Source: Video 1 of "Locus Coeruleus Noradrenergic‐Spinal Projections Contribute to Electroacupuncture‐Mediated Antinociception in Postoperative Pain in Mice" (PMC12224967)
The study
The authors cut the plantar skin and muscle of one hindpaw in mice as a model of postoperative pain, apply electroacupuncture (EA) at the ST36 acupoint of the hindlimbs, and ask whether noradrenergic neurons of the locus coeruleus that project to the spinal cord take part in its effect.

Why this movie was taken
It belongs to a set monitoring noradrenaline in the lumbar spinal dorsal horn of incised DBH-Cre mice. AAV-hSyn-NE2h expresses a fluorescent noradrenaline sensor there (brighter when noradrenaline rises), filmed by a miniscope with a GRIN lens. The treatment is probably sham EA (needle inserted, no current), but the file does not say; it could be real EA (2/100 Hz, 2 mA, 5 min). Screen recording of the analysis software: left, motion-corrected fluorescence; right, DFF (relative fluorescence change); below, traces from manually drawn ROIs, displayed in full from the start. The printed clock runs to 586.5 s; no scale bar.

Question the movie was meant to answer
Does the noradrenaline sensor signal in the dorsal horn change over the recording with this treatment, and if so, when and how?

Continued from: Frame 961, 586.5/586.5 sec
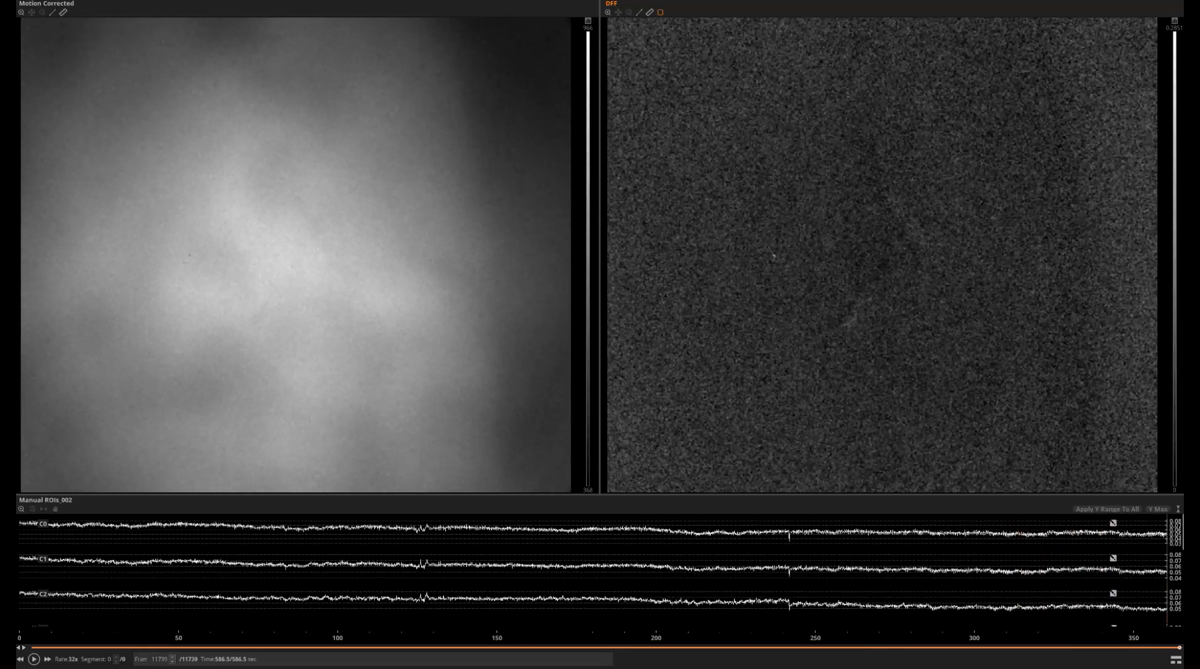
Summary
Dorsal horn neurons carry NE2h, so their fluorescence reports noradrenaline reaching them. From other work, descending axons, many from the locus coeruleus, release it here and dampen pain input, largely through α2 receptors [PMC6412536]. Recruitment of this brake should therefore lift the signal broadly for seconds or longer.

No such lift appeared in this animal, which the opening card labels sham EA. The labelled neuropil kept its pattern and dimmed slowly, from about 8.4% to 4.3% in relative fluorescence at its centre. The ROI traces, which cover only about 226-586 s, fell together by roughly 2-2.5 percentage points. They carried a jagged blip near 353 s, a sag from about 420 s, a sharp dip at 468 s as the whole field stepped down, and a square plateau at about 549-571 s.

The clearest changes were local. The border between neuropil and dark flank began dark, turned light from about 100 s, and peaked near 180-203, 238, 257, 316, 353, 400 and 453 s; it was slightly dark near 286 s and dark at the end. Vessel-like streaks reversed their light and dark sides with it. Moving or deforming tissue, perhaps with changing vessel calibre, explains these reversals better than release.

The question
The movie answers for this animal: with sham EA the sensor signal shows no sustained rise attributable to noradrenaline, only a slow decline with small steps. The frames at 6, 151, 359, 503 and 586 s show unchanged neuropil and progressively lower relative fluorescence; the traces show the decline after 226 s. The plateau near 549 s is the only broad lift, but it starts within about half a second, ends as sharply and includes the dark flank, which fits a change of light, focus or position better than release.

Companion recordings show that the sensor can report a rise here. In one mouse labelled EA at ST36, relative fluorescence climbed from about 4% to 8-9% over minutes; with optogenetic activation of locus coeruleus neurons it rose from about 4% to 19% over 6 min. The sham recording fell instead. These are single animals, needle onset is unmarked, and a weak or slow release could still hide under the decline.

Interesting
1. The border band and streaks return together, with band peaks usually about 20-60 s apart, and the border moves several times further than the streaks. The cord could be deforming, or the dark flank, if it is a vessel, could be widening and narrowing. In sleeping animals, noradrenaline oscillations drive slow vasomotion [PMC13454505], so a vascular link to noradrenaline is conceivable, but the sensor does not rise with the band. I am fairly confident that the source is mechanical or vascular, but not which. Labelled plasma plus a noradrenaline-insensitive reference fluorophore could separate them.

2. All ROIs share a brief blip near 353 s, at a band peak. It could be the animal stirring, with or without an arousal-linked noradrenaline pulse. Movement is likelier; confidence in any pulse is low. Synchronised body video or EMG, a binding-dead sensor and optogenetic silencing of the locus coeruleus would test this. An α2 agonist would be a poor test, because sensors of this family are built on an α2 receptor [PMC13454505] and would probably bind it.

3. The neuropil dims through most of the recording. Bleaching is probable, but falling noradrenaline tone, perhaps as the animal settles, or focus drift could contribute. The field-wide step near 468 s cannot be bleaching. Confidence is moderate for bleaching and low for tone. Intermittent illumination or the binding-dead sensor would measure bleaching; blocking noradrenaline reuptake at the end would show whether the sensor can still respond.

